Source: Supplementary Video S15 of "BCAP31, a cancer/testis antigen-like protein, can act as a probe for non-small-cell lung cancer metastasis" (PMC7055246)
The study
The authors lower or raise BCAP31, an endoplasmic reticulum membrane protein, in three cultured human lung cancer cell lines (A549, PLA-801D, GLC-82) and compare the behaviour of the cells with that of matched controls.

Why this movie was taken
It is one of 23 recordings, one per cell condition. By the order in the supplement, this is PLN: PLA-801D cells stably infected with control lentivirus, the control for the stable BCAP31 knock-down (PLS). Live, unlabelled cells were imaged by digital holographic microscopy (HoloMonitor M4, 635 nm laser). No fluorescent marker is shown: grey level reports optical thickness, on a printed scale from 0 (black) to 12 µm (white). One panel, drawn as a tilted 3D view, with a printed scale bar to 200 µm. The methods state imaging every 15 min for 96 h; no clock is printed, the file has only about 103 distinct frames, and the exact span shown is unsure.

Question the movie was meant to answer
How do these control cells move, and how do their area, shape and thickness behave over time?

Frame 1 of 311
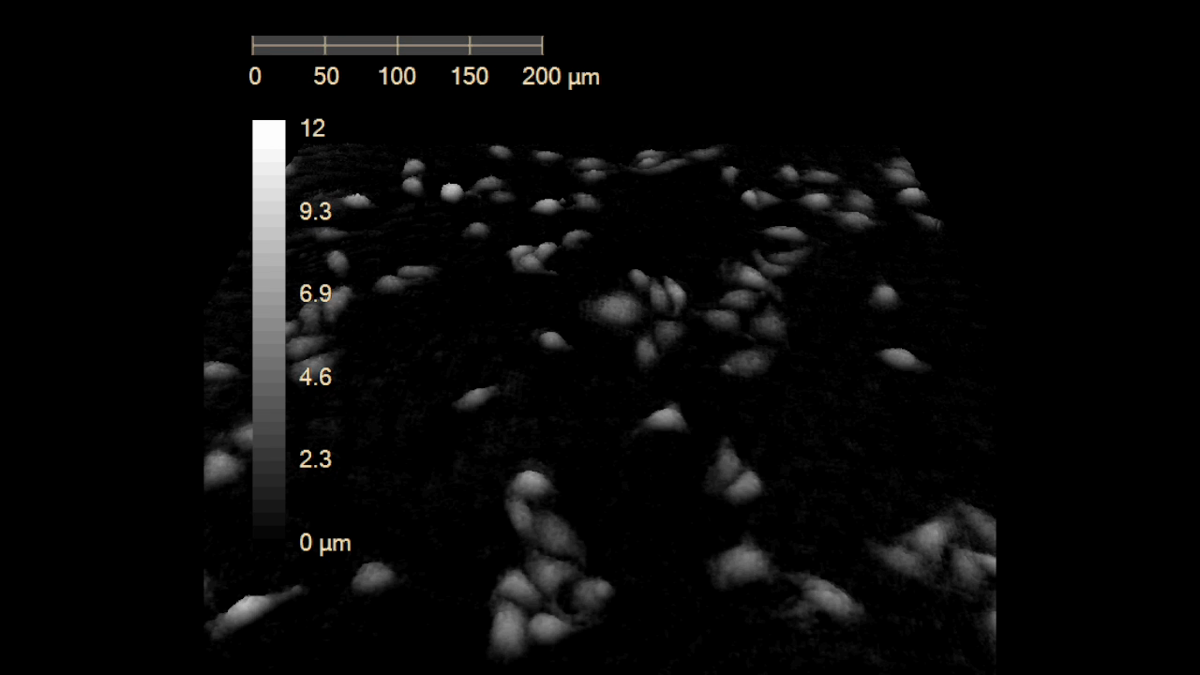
These are PLA-801D cells, a human lung cancer line, attached to the floor of a culture dish. Adherent cells of this kind generally move by pushing out a thin actin-driven lamella, gripping the substrate through integrin adhesions and pulling the rear forward by actomyosin contraction. They usually round up to divide, then spread again. Contrast here comes from the phase delay of light through each cell, so thickness and dry-mass density both contribute: a spread cell reads low, a rounded one high. These cells carry control lentivirus, so the movie should supply the baseline of motility, spreading and growth against which loss of BCAP31, an ER membrane protein involved in protein export and apoptosis signalling, is judged.

The culture is now well below confluence. Cells sit alone or in small contact groups, with much bare substrate left for migration and growth. Most are low to moderate domes, thickest over the middle, probably the nucleus, and thinning toward the edge. Some are drawn out into tapered ends, notably an isolated spindle-shaped cell in the foreground, which suggests polarity, though one frame cannot show movement. Touching cells keep distinct boundaries. One compact, bright cell in the distance is rounded, perhaps mitotic or loosely attached; later frames could distinguish these.

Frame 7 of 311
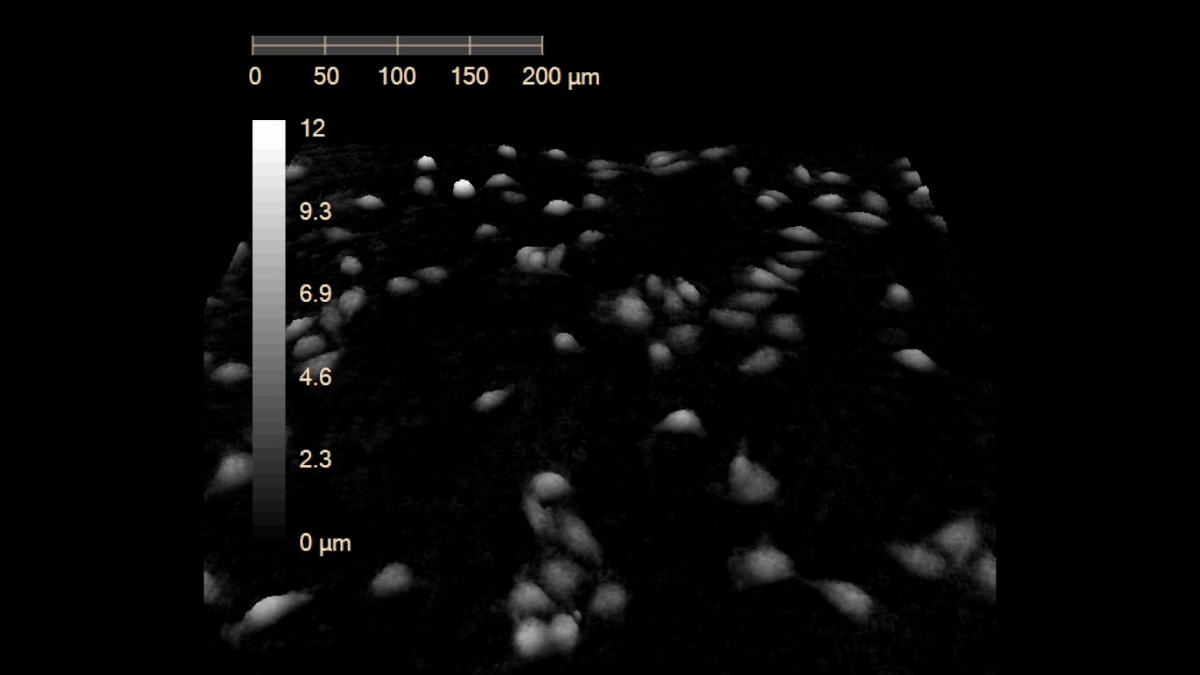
The cells are remodelling their edges and contacts, with little net migration: nearly all shift the same way together, so that common shift is probably field movement rather than crawling. Against it, several cells pull in their thin margins and become more compact. In the large foreground group, gaps open between neighbours, and two touching cells at its near edge round up and thicken. Actomyosin contraction outpacing lamella extension, with some adhesions released, would explain this.

Contacts change unevenly. Two foreground cells that had a clear boundary now read as one tapered mass, probably from overlap or tight apposition; fusion cannot be inferred. Nearby, two separated cells appear linked by a thin strand, perhaps a retraction fibre or a process left as they drew in.

The distant rounded cell has become brighter, near the top of the thickness scale, and a neighbour has brightened too. This fits mitotic rounding, but neither has divided, so weakened attachment or early death remains possible.

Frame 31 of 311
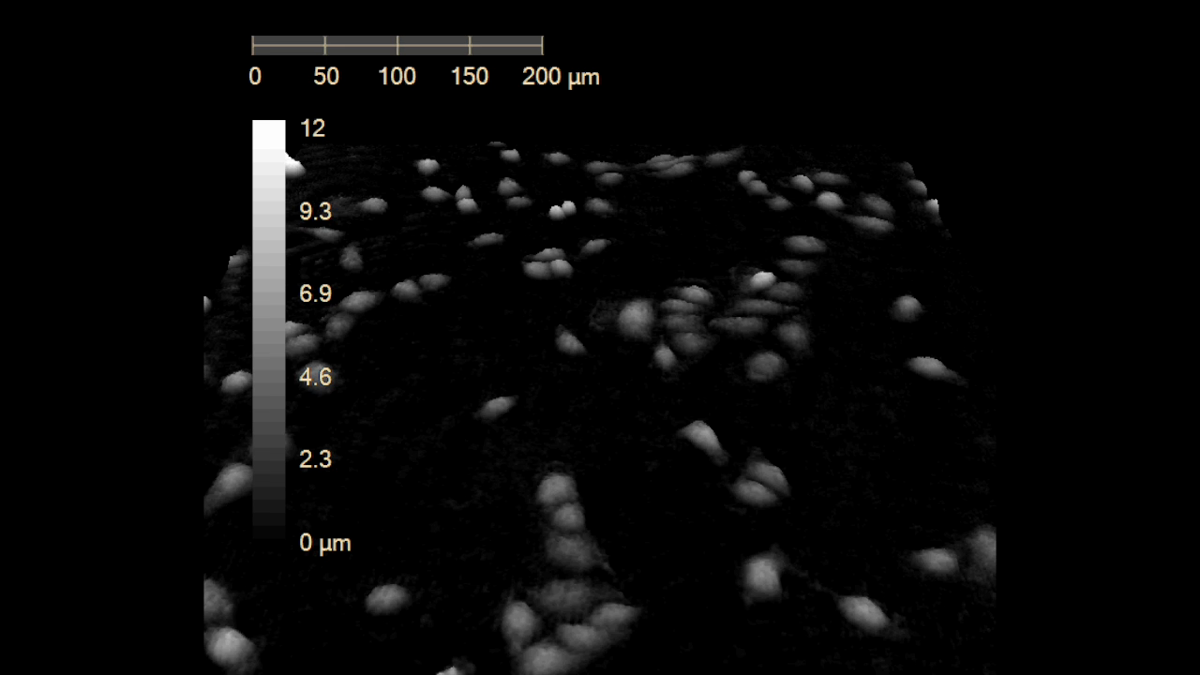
The culture is proliferating: two distant cells complete division. The bright rounded cell noted earlier splits into a touching pair that dims as the daughters respread, so its rounding was mitotic. A nearby cell then rounds to near the top of the thickness scale and splits in turn; its daughters are still compact and thick, probably because their adhesions and lamellae have yet to rebuild. A cell in the mid-field cluster has also thickened, but has not visibly divided.

The foreground group shows the opposite, reversible behaviour. Its two rounded near-edge cells flatten without dividing, so contraction fits them better than mitosis. Neighbours slide past one another: one stretches into a long taper, then shortens, while a central cell spreads thin. The apparently merged pair again shows a boundary, which reorients as they shift, supporting close apposition over fusion. The isolated spindle cell withdraws its tapered end and becomes compact, probably through adhesion release and rear contraction.

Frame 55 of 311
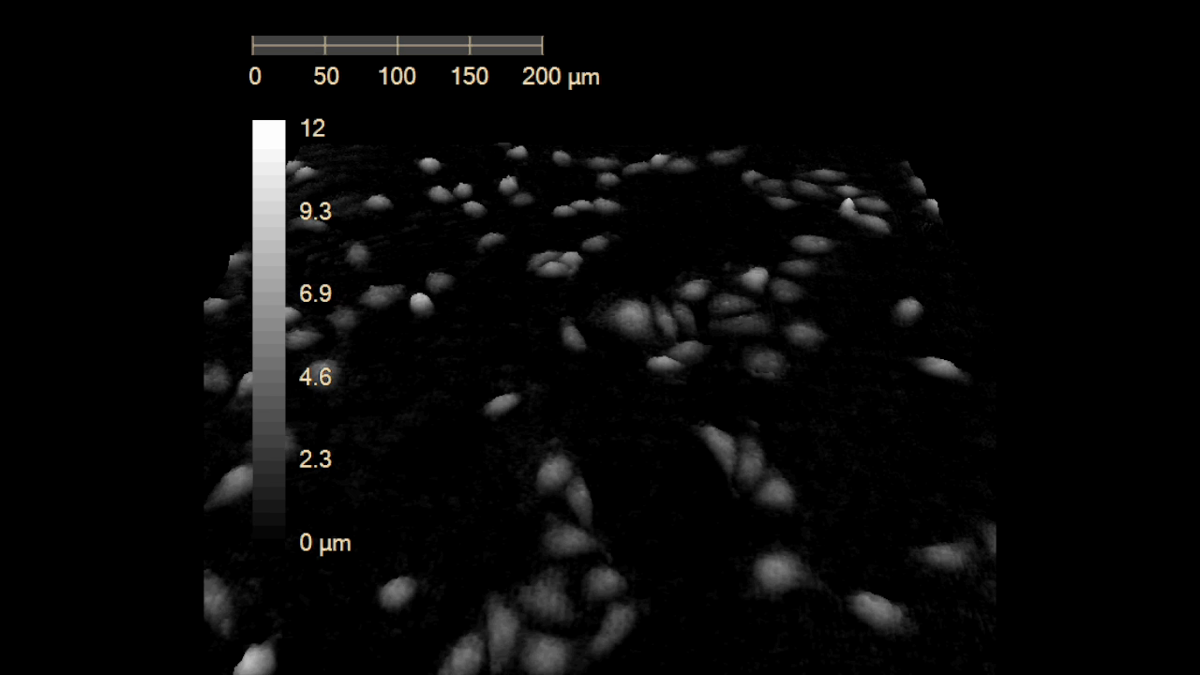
The culture keeps dividing while its groups loosen and rearrange. In the far field, the last pair of daughters thins out and lies flat in a row, confirming that division rebuilds adhesions and lamellae. At the far side edge a rounded cell splits into two bodies that soon lose height. Another distant cell rounds to near the top of the thickness scale and splits soon after; one daughter flattens at once, while its sister stays compact against an elongated neighbour. The thickened cell in the mid-field cluster dims to about 7 µm and keeps a thin margin without dividing, so its thickening did not lead straight into mitosis; contraction would explain it, though later entry is not excluded. A newly rounded, bright cell beside the loose mid-field chain may be entering mitosis.

Elsewhere cells crawl and change partners. An elongated lone cell stretches and meets a nearby pair, whose members pivot and lengthen into a staggered trio. Foreground neighbours separate: one narrows into a taper, another rounds up at the group's edge, and gaps open. Contact therefore does not lock these cells in place, probably because their junctions are weak or turn over fast enough for individual traction to reshape the group.

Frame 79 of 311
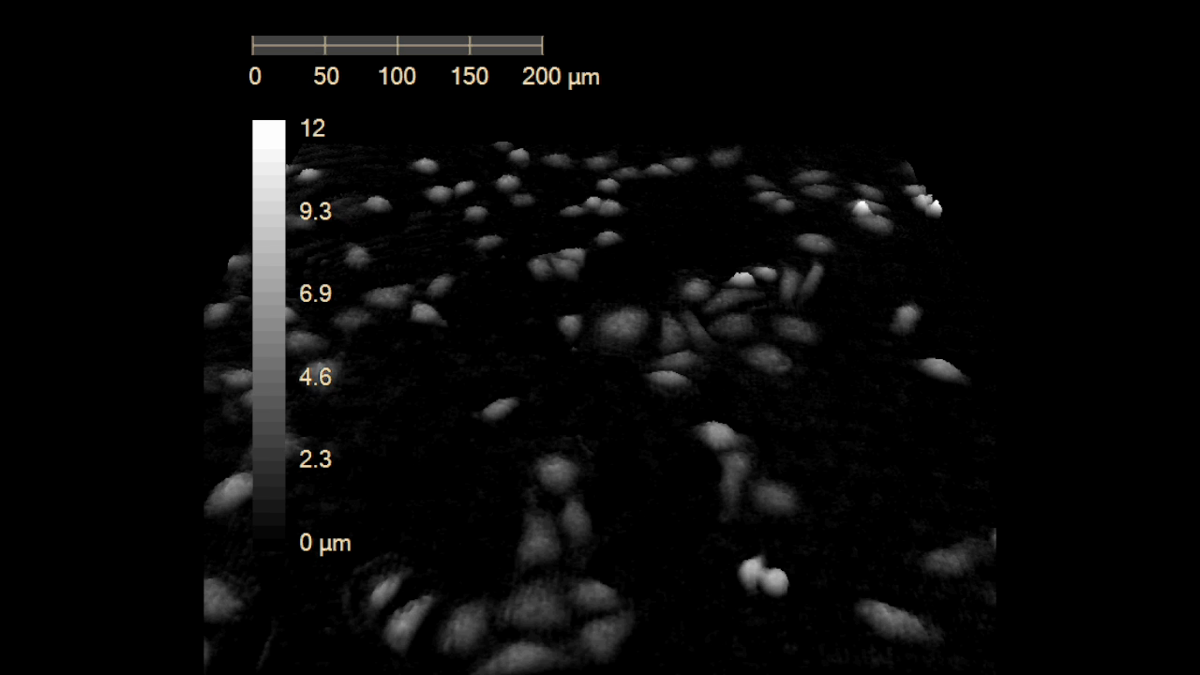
Mitosis continues in the open and within groups, so these control cells keep cycling wherever they sit. The isolated foreground cell goes from low dome to a thick sphere near 12 µm from one recorded image to the next, then splits into a compact pair that is still thick. At the back of the mid-field cluster, the cell that had thickened and then dimmed draws in its margin, rounds and divides, one daughter staying thicker than the other; its earlier thickening thus came before mitosis rather than replacing it. Two cells at the far side edge also round together, and three thick bodies then lie there, so at least one probably divided. The quick rise probably combines adhesion loss, cortical actomyosin tension and osmotic swelling. The bright cell beside the loose chain instead dims and tapers without dividing, so its rounding was probably contractile.

In the far group, the compact daughter of the earlier division regains full height while resting against and over its neighbours, where overlapping bodies add their optical thickness. The large mid-field cell pushes a thin margin toward its neighbours, then withdraws it, a trial protrusion that probably failed to secure adhesions. In the staggered trio, the head cell contracts and thickens as its neighbour elongates. Beside the foreground group, a tapered cell crawls in from the near edge to lie next to the low lone cell there; the two are neighbours, not daughters.

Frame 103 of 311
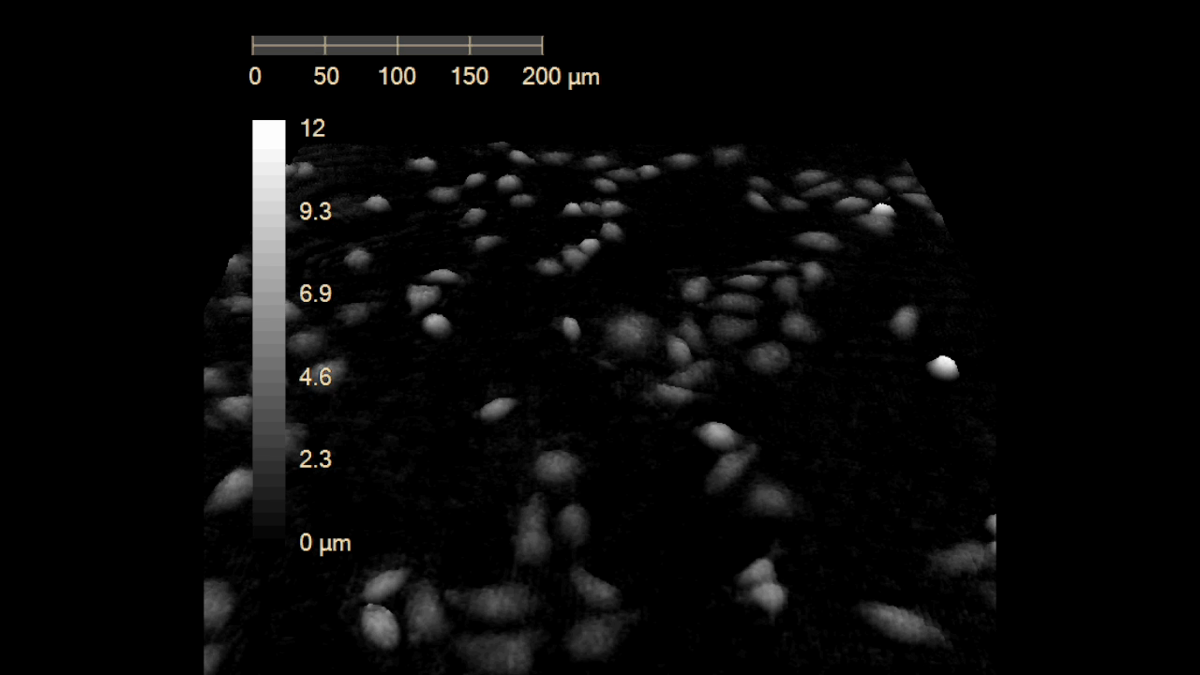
Recent daughters rebuild their adhesions while another cell appears to enter mitosis. The isolated foreground pair dims from its post-division peak, tapers at its edges and pivots while still touching. The pair at the back of the mid-field cluster flattens faster, into low, elongated cells, so respreading rates differ between pairs. In the far group, an older daughter still stands near 12 µm on top of its neighbours, long after its sister flattened; probably it cannot reach free substrate there. The lone tapered cell at the far side of the field keeps its shape for about half the interval, then abruptly retracts and brightens to near 12 µm. That speed fits mitotic rounding, but it has not divided, so detachment or early death remains possible.

Elsewhere, shape changes reverse without division. In the foreground column, one cell draws into a narrow spindle, then shortens to an oval, while below it a neighbour stretches into a low bar and gaps open within the group. The staggered trio swings into a looser chain. Shifting protrusion and contraction probably drive this, with adhesions turning over fast enough to let neighbours part.

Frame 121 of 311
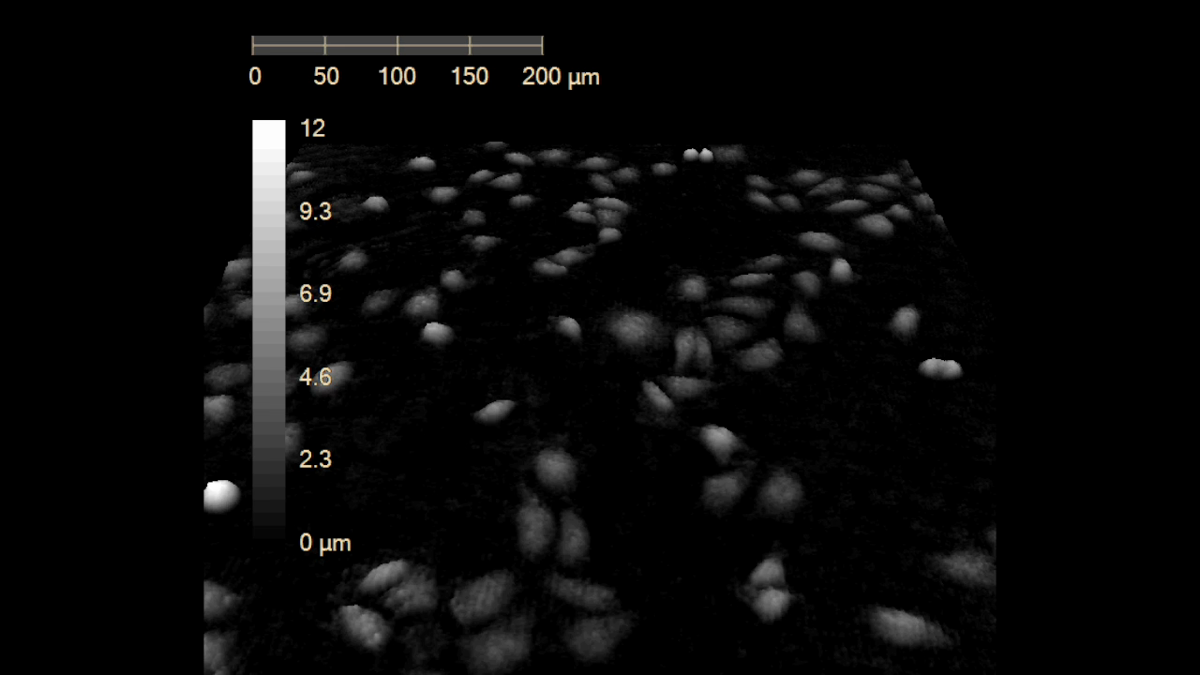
Mitosis continues in several separate parts of the culture, at different stages. The lone cell that had abruptly rounded splits into two thick daughters, so its rounding was mitotic rather than detachment or death. The daughters first stand slightly apart, then dim and press together, probably as cortical tension relaxes and adhesion resumes. At the far edge, another cell rounds rapidly and has just become two small, bright spheres. A tapered cell at the near side retracts its ends, becomes oval and then a sphere near 12 µm. This stepwise rounding fits mitotic entry, but division is not yet visible.

Interphase cells keep reshaping. In the far group, the daughter that had stood on its neighbours moves off them and at once becomes low and elongated, which supports lack of free substrate, rather than arrest or death, as the reason for its delay. The isolated foreground daughters spread thin margins and blur together, then contract so that their boundary returns: respreading is not a one-way process. The low bar-shaped foreground cell shortens to an oval, while two mid-field neighbours draw out side by side, consistent with continuing adhesion turnover and shifting actomyosin tension.

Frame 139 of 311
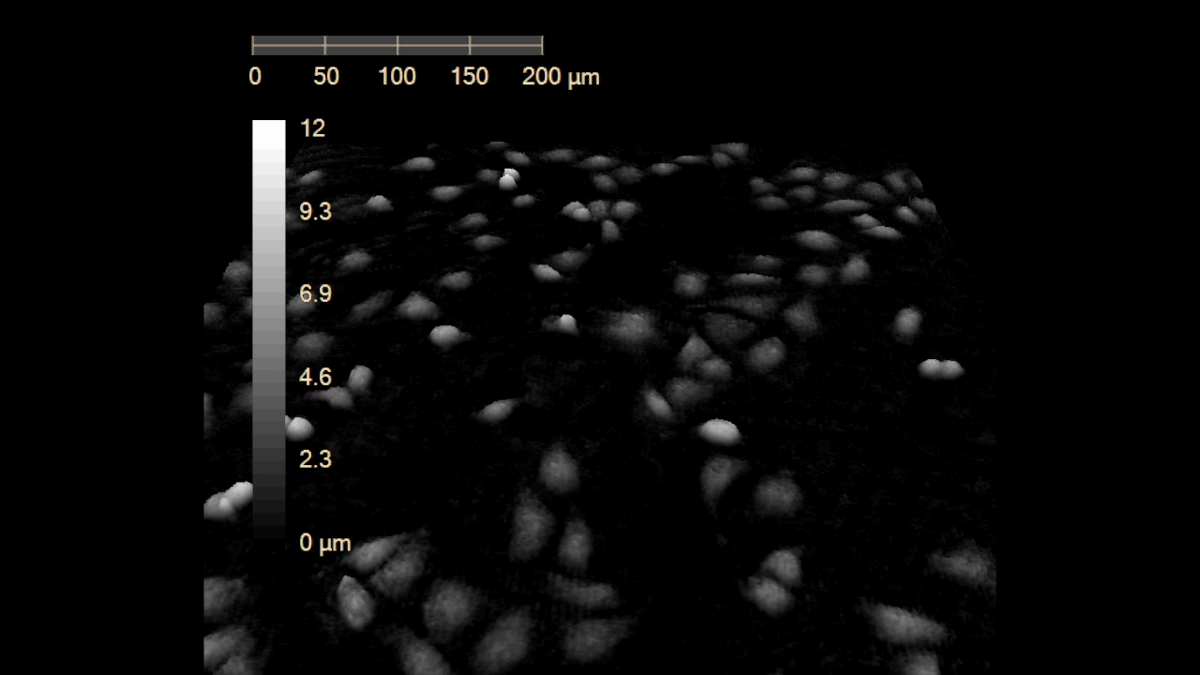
The culture goes through a burst of divisions, with five cells completing mitosis. The near-side sphere splits into two thick, touching daughters, confirming that its stepwise rounding was mitotic entry. Just beyond it, a low, spread cell rounds to a bright sphere and divides within a few recorded images; its daughters are already dimmer and tapered, so adhesion resumes quickly. A low cell between these two also rounds and shows a second lobe, though the scale bar hides part of it; its visible daughter stays compact. A cell in the far group also rounds, divides and leaves two low, elongated daughters. Another distant cell has only just split and is still thick.

Respreading again varies. The far-edge spheres from the last note flatten early, whereas the lone pair stays compact and touching, perhaps because its adhesions mature more slowly.

Among the other cells, the one at the head of the staggered trio stretches into a long taper, then snaps back into a thick oval. Rear release and actomyosin contraction would explain this; mitotic entry is possible, but the cell has not become a sphere. The two drawn-out mid-field neighbours shorten and shift, so their elongation was temporary.

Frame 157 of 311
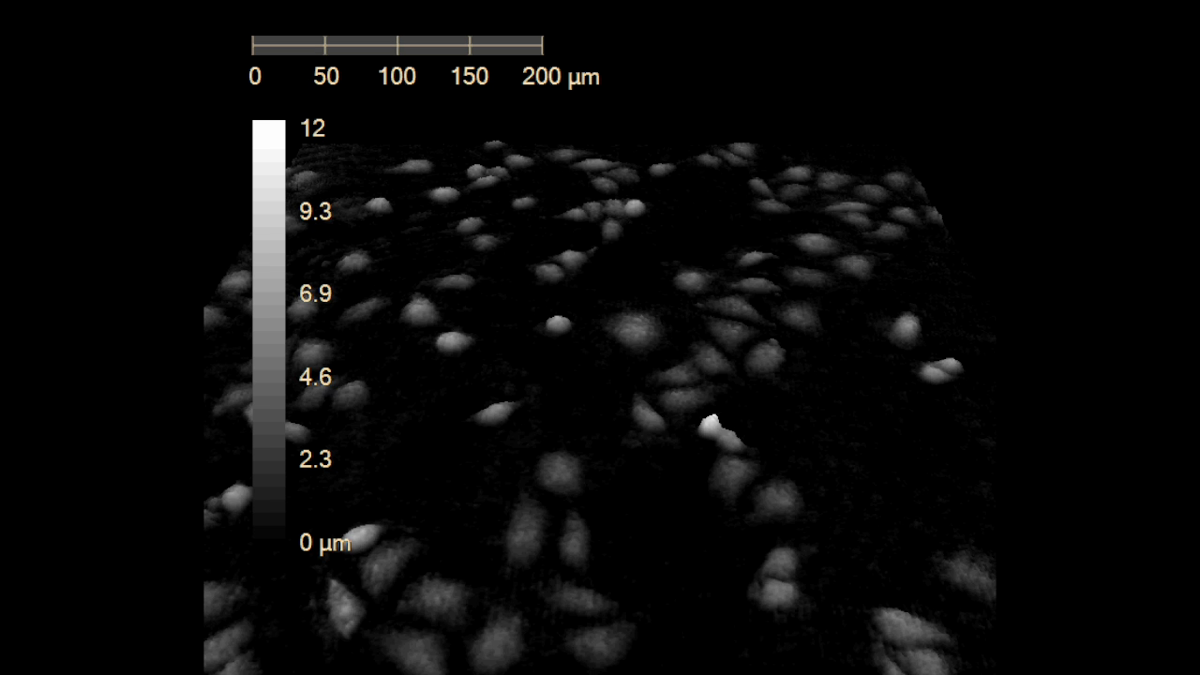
The thick oval cell at the head of the staggered trio was entering mitosis. It rounds to a sphere near 12 µm, then splits into two touching spheres. By the end one daughter has already flattened and lengthened while its sister stays near the top of the scale, so even sisters rebuild adhesions at different rates.

Earlier daughters are respreading. The most distant pair dims and moves apart, the near-side pair thins, with one member staying more compact, and the lone pair at last lowers and pivots while touching. A cell in the far group has just brightened, which may be mitotic entry, but one image cannot settle it.

In the foreground group, a long, low cell pulls in its taper, thickens to an oval and leaves a gap from its neighbour. Contraction with adhesion release fits, though early mitotic rounding is possible. Mid-cluster cells instead flatten into low, elongated shapes, probably as protrusion outpaces contraction.

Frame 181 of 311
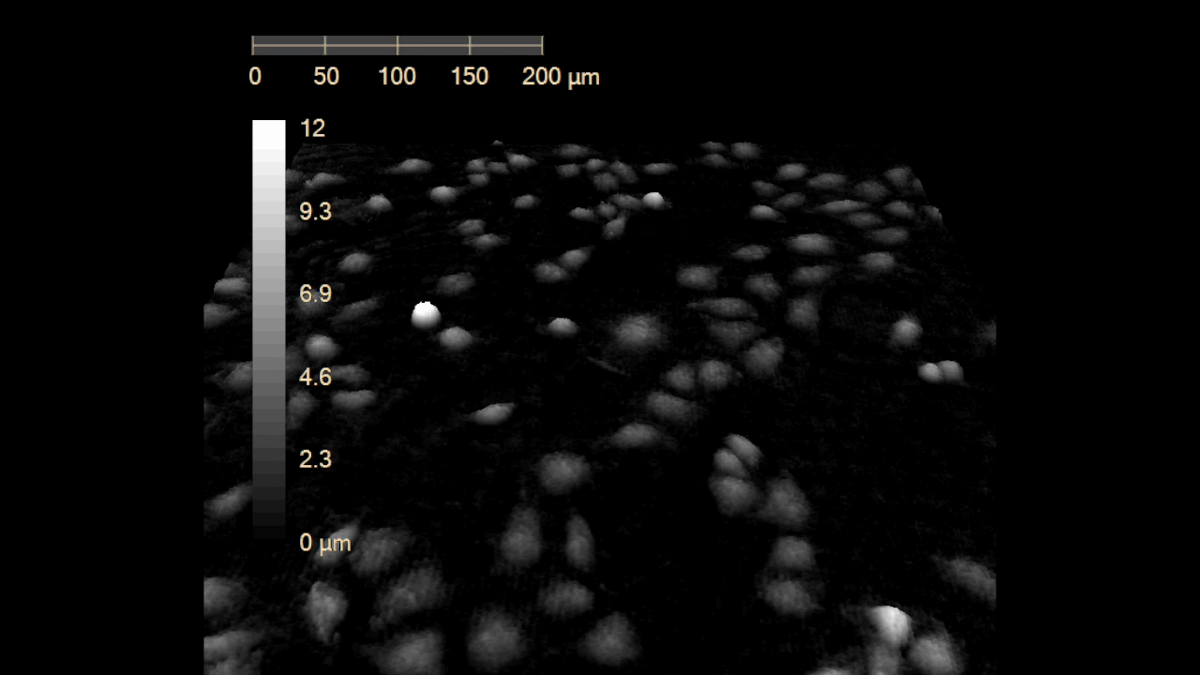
Mitosis keeps adding cells while recent daughters respread. At the head of the former trio, the thick daughter loses height over several images until it matches its sister; both lengthen side by side against the next cell, so the lag between sisters was temporary. In the far field, a low cell rounds to near 12 µm, splits promptly and its daughters soon dim. Two others now look like mitotic entries: a mid-field dome becomes a bright sphere within one recorded image, and a near-edge cell draws out, then thickens sharply. Neither has divided. The far-group cell that brightened earlier stays only moderately thick and moves off its neighbours undivided, weakening the mitotic reading.

The isolated foreground daughters shift contact: one curves into a crescent around its sister, then shortens to an oval as their boundary widens. Probably its margin spread along the sister before contracting. At the mid-field cluster's edge, a cell detaches and turns as a low spindle, consistent with weak junctions.

